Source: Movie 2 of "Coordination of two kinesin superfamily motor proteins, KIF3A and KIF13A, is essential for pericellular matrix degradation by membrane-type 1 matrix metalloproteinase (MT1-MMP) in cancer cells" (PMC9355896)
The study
The authors ask which kinesins, motors that carry cargo along microtubules, are involved in moving vesicles containing MT1-MMP, a membrane-anchored protease, in the invasive human fibrosarcoma line HT1080. They use siRNA knockdown, matrix degradation and invasion assays, and live imaging of tagged proteins.

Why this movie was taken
It is part of the live imaging of tagged kinesins together with MT1-MMP. HT1080 cells were transfected with MT1-RFP (red, MT1-MMP fused to RFP) and KIF13A-GFP (green, the kinesin KIF13A fused to GFP); overlap appears yellow. No siRNA or drug is mentioned. Cells sit on a gelatin-coated coverslip. Single panel, confocal, one image every 3 s according to the caption; no clock printed. Scale bar 22 µm.

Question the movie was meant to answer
Where in the cell are the MT1-RFP and KIF13A-GFP signals, do they coincide, and how do they move, if at all, over time?

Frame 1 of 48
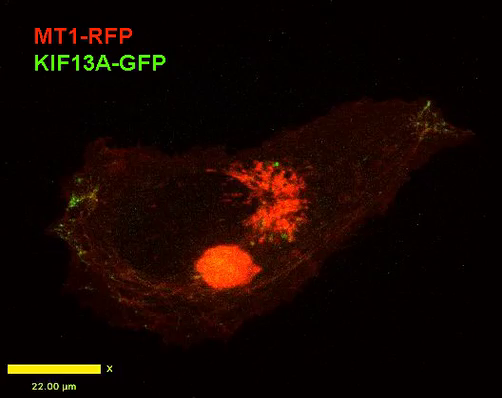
This HT1080 fibrosarcoma cell carries two tagged partners of a possible delivery system: MT1-MMP, a membrane-anchored protease that cuts matrix at the cell surface, and KIF13A, a kinesin-3 motor. In other cells, KIF13A walks toward microtubule plus ends, which mostly point outward, and carries Golgi- and recycling endosome-derived membranes. MT1-MMP is made through the Golgi, then repeatedly endocytosed and returned to the surface, so sustained matrix degradation depends on vesicle transport. The movie asks whether this motor and protease share carriers and move together.

At the start, the two proteins have largely different distributions. MT1-RFP is concentrated in a lobed cluster beside the dark oval that is probably the nucleus, consistent with Golgi and pericentriolar endosomes, while a faint signal across the cell probably includes surface protein. KIF13A-GFP gathers at the opposite ends of the elongated cell, as expected of a motor that reaches plus ends, with a few puncta bordering the MT1-RFP cluster. Some peripheral structures contain both signals, making them candidate shared carriers, although a still frame cannot show transport. The intense round body, over 10 µm across, may be an overexpression aggregate or a swollen compartment; its near-saturated signal makes overlap there unreliable.

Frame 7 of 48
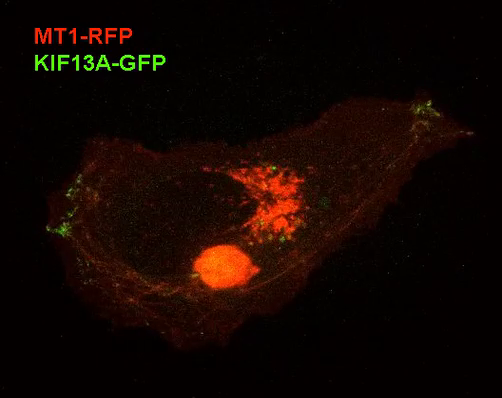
KIF13A-GFP is rearranging quickly within the cell ends, while the main MT1-MMP store stays put. At the end nearest the nucleus, the KIF13A patch breaks up as puncta and short strands line the periphery, then signal gathers at the pointed tip. This fits motor-bound membranes moving and accumulating at microtubule plus ends; in other cells KIF13A also pulls recycling endosomes into tubules. Most single carriers cannot be followed between frames, so sliding microtubules or focus changes could contribute.

Most newly concentrated KIF13A carries little visible MT1-RFP. The nearby mixed-signal focus stays farther inside and dims. At the opposite end KIF13A also brightens at the corner, ahead of a fainter mixed network, and a short streak begins to reach from the corner along the concave margin toward the thin projection. So far, the two proteins share some peripheral membranes without clearly travelling together.

The membrane between the KIF13A patch and the tip spreads outward by about 5 µm within a few images, then slips partly back. That is very fast for a steadily growing actin sheet, so a ruffle or flap unfolding into focus is as likely, and the nominal 3 s interval may not be exact.

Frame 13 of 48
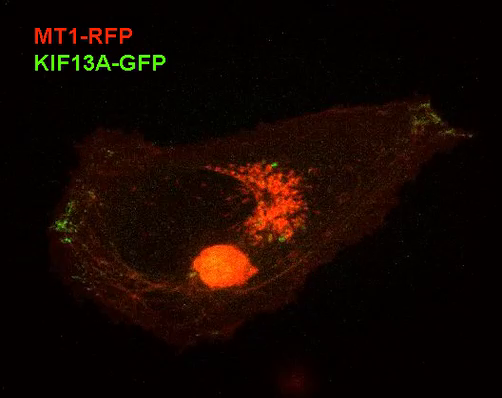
KIF13A-positive membranes keep remodelling at both cell ends, and the far end, across the cell from the nucleus, now makes the better case for shared carriers. There, the KIF13A-GFP cluster opens into a loop-like mesh. A brighter stretch lies on the concave margin about 6 µm from the corner, where it mostly pauses, and separate KIF13A signal appears at the base and along the thin terminal projection. The inner mesh, and more weakly the margin stretch, also contain MT1-RFP, so some protease probably shares KIF13A-bearing endosomal membrane near microtubule plus ends. Co-motion is still unproven, because the mixed mesh does not move as a unit and membranes packed into a thin end can overlap by chance.

At the end nearest the nucleus, KIF13A leaves the pointed tip, loosens along the edge and regathers slightly inward, still with little MT1-RFP. The accumulation is therefore dynamic rather than a fixed deposit. The sheet that had spread beside the tip draws back by about 3 µm while the margin on either side advances by 2 to 3 µm, as a ruffling edge would.

The perinuclear MT1-RFP store stays in place, with only small changes in its outline. Two KIF13A puncta at its border barely move, suggesting tethered or idle membranes rather than carriers leaving it.

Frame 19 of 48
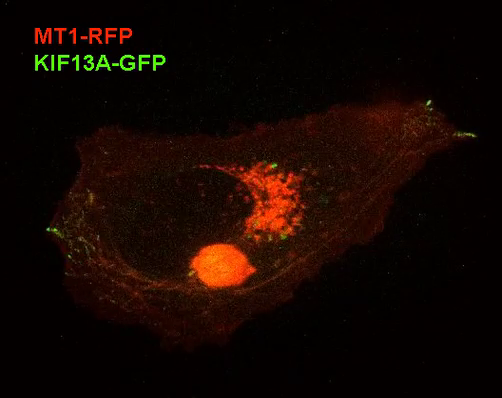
KIF13A travels along the far margin into the thin projection, the clearest directed movement so far. The bright stretch that had paused between corner and projection advances about 2.5 µm per image, near 0.8 µm/s if images are 3 s apart, then spreads to the projection's tip, leaving a second compact deposit at the corner. That outward course and speed fit kinesin-driven transport along microtubules, although a microtubule sliding with its membranes would look similar. The mixed mesh behind fades. The corner deposit shows little MT1-RFP and the projection only some, which could equally be surface protein on the thin process. This weakens the earlier case for shared carriers: the proteins may meet on peripheral endosomes and then separate, or KIF13A, probably overexpressed, may reach plus ends with little MT1-MMP cargo.

At the end nearest the nucleus, KIF13A regathers at the pointed tip, so it has now filled, left and refilled that site. Fine puncta and strands persist behind it, and the membrane just beside the tip draws back slightly, sharpening the point.

The perinuclear MT1-RFP store and its bordering KIF13A puncta hold position, with no visible outward stream. The MT1-RFP haze crossing the cell comes from an out-of-focus body that entered from outside; it covers roughly 12 to 17 µm per image, so it is floating material rather than protease delivery.

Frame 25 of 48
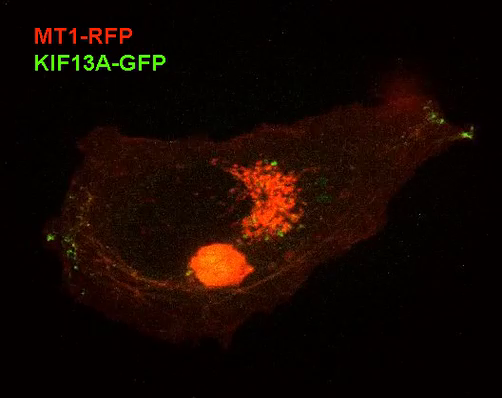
KIF13A leaves the tip near the nucleus and the corner at the far end, while the thin projection keeps its deposit, so sites within one cell fill and empty independently. Near the nucleus, the tip deposit holds briefly, breaks up and then begins to regather as a small spot at the point, with a group of puncta a few micrometres back along the edge, mostly without obvious MT1-RFP. At the far end, some mixed strands reappear before the corner's KIF13A spreads into a chain reaching several micrometres along the margin toward the projection, with little MT1-RFP. KIF13A in the projection first loosens and then condenses into a knot near its tip. Motor detachment, dynein pulling membranes back, or microtubule shrinkage could empty the near tip; the movie cannot separate them.

The perinuclear MT1-RFP store is not inert. Its thin extension over the nucleus shortens and breaks up, while a faint, short process appears at times on the opposite side. These resemble endosomal or Golgi tubules and show no clear KIF13A, so the motor may not be what shapes them. The KIF13A puncta at the store's border still barely move, though a few fainter ones become visible beside them.

The floating MT1-RFP body has crossed the cell and now hovers, still blurred, just beyond the far margin.

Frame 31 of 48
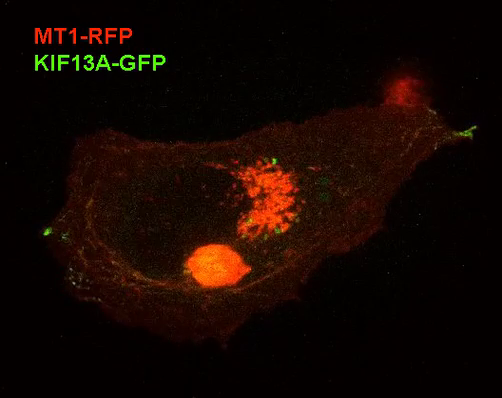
KIF13A makes a second run from corner to projection at the far end while it concentrates at the tip near the nucleus. At the far end, the corner cluster disperses as a spot moves along the margin by about 1.5 µm per image and merges with the projection's knot, which spreads into a longer, forked deposit reaching its tip. The intermediate positions are visible, so at least part of the projection's gain is delivery along this edge, as expected of a plus-end motor; the travelling spot shows no clear MT1-RFP. Only faint mixed strands remain behind. Near the nucleus, KIF13A condenses into a bright spot at the point as the edge puncta thin out, and a few small puncta appear farther along the margin. The near spot carries no obvious MT1-RFP and the projection deposit only a modest amount.

The perinuclear store keeps reshaping: its thin extension over the nucleus lengthens again, and the short process opposite becomes a distinct, apparently separate MT1-RFP rod. This could be a tubular carrier pinching off, but it neither travels outward nor shows clear KIF13A. The bordering KIF13A puncta hold position and a brighter mixed spot appears within the store's lower lobe, so KIF13A is not seen exporting MT1-MMP from the store. The floating MT1-RFP body comes into focus beside the far margin, apparently settling there.

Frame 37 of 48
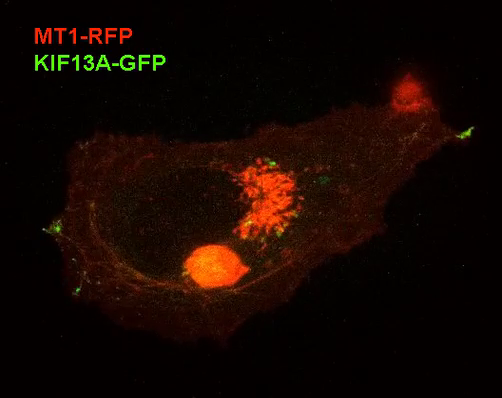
KIF13A stays at both cell ends this time but changes form, so the motor-bearing membranes are being rebuilt in place. Near the nucleus, the compact tip spot first grows to its brightest so far, then elongates and opens into a looser cluster with fine strands still reaching the point. Farther along that margin, scattered puncta give way to a short chain ending in a brighter KIF13A spot, with little obvious MT1-RFP. Membranes gathering along microtubules near the edge could produce this. At the far end, the forked deposit shortens into a wedge at the projection's tip, and the mixed strands behind it fade.

The perinuclear MT1-RFP rod fragments and dims without travelling outward, and the extension over the nucleus fades. Small MT1-RFP fragments appear below the store, but none can be followed to the edge, and the bordering KIF13A puncta hold position. The rod's fate weakens its earlier reading as an export carrier.

The MT1-RFP body beside the far end sharpens further and stays at the margin. Because it arrived from outside, it is more likely a cell fragment or other shed material adhering there than a bleb of this cell. It shows almost no KIF13A.

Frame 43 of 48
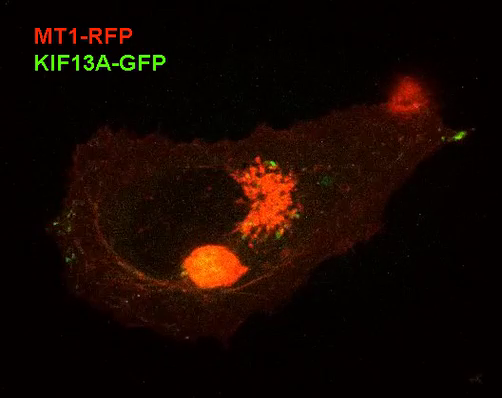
KIF13A-bearing membranes draw back from the outermost points at both cell ends, by different routes. Near the nucleus, the tip cluster slips inward and spreads into a row along the edge, then disperses into dim puncta, leaving the point almost empty. The spot farther along that margin also weakens. KIF13A-GFP stays bright at the perinuclear store's border, so bleaching is unlikely to explain the loss. At the far end, the wedge first compacts at the tip, then stretches back along the projection, and most signal ends nearer its base. This looks like inward movement along the projection, probably by dynein or with shrinking microtubules.

MT1-RFP does not clearly accompany either shift, and the mixed strands at the far end fade further. The perinuclear store keeps its position while its fringe retracts and reforms. Small MT1-RFP fragments beside and below it come and go, and a ring-like one, possibly an endosome, appears nearby and stays put. None clearly reaches the edge or carries obvious KIF13A.

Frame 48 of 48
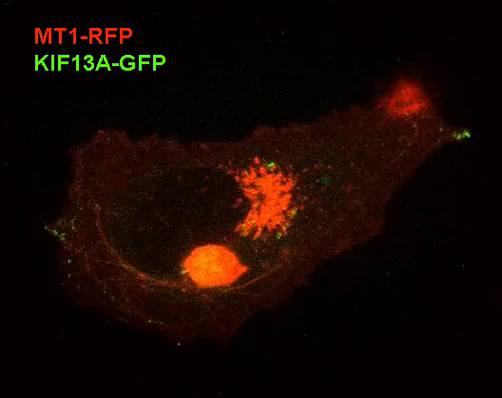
KIF13A returns to the point near the nucleus, so the preceding withdrawal was another phase of repeated filling and emptying, but this refill is weak. A compact spot forms there first, then loosens into puncta and a short strand running inward from the point, while the spot farther along the margin fades. The bright KIF13A across this whole end remains at roughly a quarter of its level in the first third of the movie, while the far end holds more than at the start; part of the change could be membranes leaving focus. In the far projection, KIF13A remains and breaks into a few small clumps, with signal shifting slightly back toward the tip. Repeated plus-end arrival followed by detachment, dynein-driven return or microtubule shrinkage would fit, but this movie cannot identify the cause.

Neither end gains obvious MT1-RFP. The perinuclear store keeps its position, and the KIF13A puncta along its border still barely move; some overlap MT1-RFP, which could mean shared membranes or close neighbours.

Overall, the two proteins coincide in limited places, mainly at the store's border and intermittently near the periphery, but mostly behave separately. KIF13A could be followed outward along the far margin, most clearly on membranes with little MT1-RFP. Without a trackable carrier clearly bearing both, the movie does not show KIF13A transporting MT1-MMP, nor rule out dim, rapid or rare shared carriers.

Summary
In this HT1080 cell, most bright intracellular MT1-MMP sits in a perinuclear store, probably Golgi and pericentriolar endosomes, while KIF13A repeatedly fills and empties sites at the two cell ends. Times assume 3 s per new image and skip four repeated frames; a companion movie with the same caption carries a clock of 1.5 s per image, so they are nominal. At the start, KIF13A forms patches at both ends. By 33 s (frame 13) it forms a mesh with MT1-RFP at the far end. KIF13A then runs along the margin from the far corner into the thin projection (frames 14 to 18, near 0.8 µm/s), and again in frames 25 to 29. By 66 s (frame 25) the mesh has given way to compact KIF13A deposits. Near the nucleus, KIF13A fills and leaves the pointed tip: it is bright there at 99 s (frame 37), nearly gone at 117 s (frame 43) and partly back at 129 s (frame 48). Bright KIF13A across that end falls by about three quarters from frame 16 to 43, while the far end keeps more than it began with. Arrival at microtubule plus ends followed by detachment, dynein-driven return or microtubule shrinkage would fit, but microtubules are not labelled. The store reshapes at its fringe and creeps about 2 µm toward the nucleus-side end, without visible export to the edge.

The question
The movie answers this partly. Location is clear: most bright MT1-RFP is perinuclear, while KIF13A-GFP is mainly at the cell ends, with a few puncta at the store's border (frames 1 to 48). Coincidence is limited: the far-end mesh and a focus inside the near end are the best cases (frames 1 to 13), with some border puncta. The near-tip deposits show little MT1-RFP (frames 25, 37 and 48), and the far-projection deposits a modest amount that could be surface protein. Overlap in the intense round body is unreliable. KIF13A moves outward along the far margin, the second run without clear MT1-RFP, but border puncta barely move. No carrier clearly bearing both can be followed, so joint transport is neither shown nor excluded; a companion TIRF movie does show tubules with both signals.

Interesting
First, faint strands curve around the nucleus and persist from frame 1 to 48. Most have the signal balance of MT1-RFP alone; only the arc facing the nucleus-side end shows extra KIF13A, which fades late. They could be endosomal tubules along microtubules. I am fairly sure of the strands, unsure of shared membrane. Test with labelled microtubules, Rab11 and single-label controls.

Second, far-end KIF13A shifts from a broad corner patch (frame 1) to the thin projection (frames 37 and 48), with two visible runs along the margin. Microtubules ending there may be more stable or more attractive to the motor. I am confident of the shift and the runs, not of why the projection wins. Test with EB3 or tubulin imaging in z-stacks.

Third, an MT1-RFP-rich body with almost no KIF13A drifts in from outside (frame 13), crosses the cell out of focus, reaches the far margin by frame 20 and settles into focus there (frames 29 to 48). It is not a bleb of this cell; a fragment shed by another transfected cell is likely, though its identity is unproven. It could bring active protease to this site. Test with a membrane dye, three-dimensional imaging and fluorescent gelatin to detect degradation beneath it.

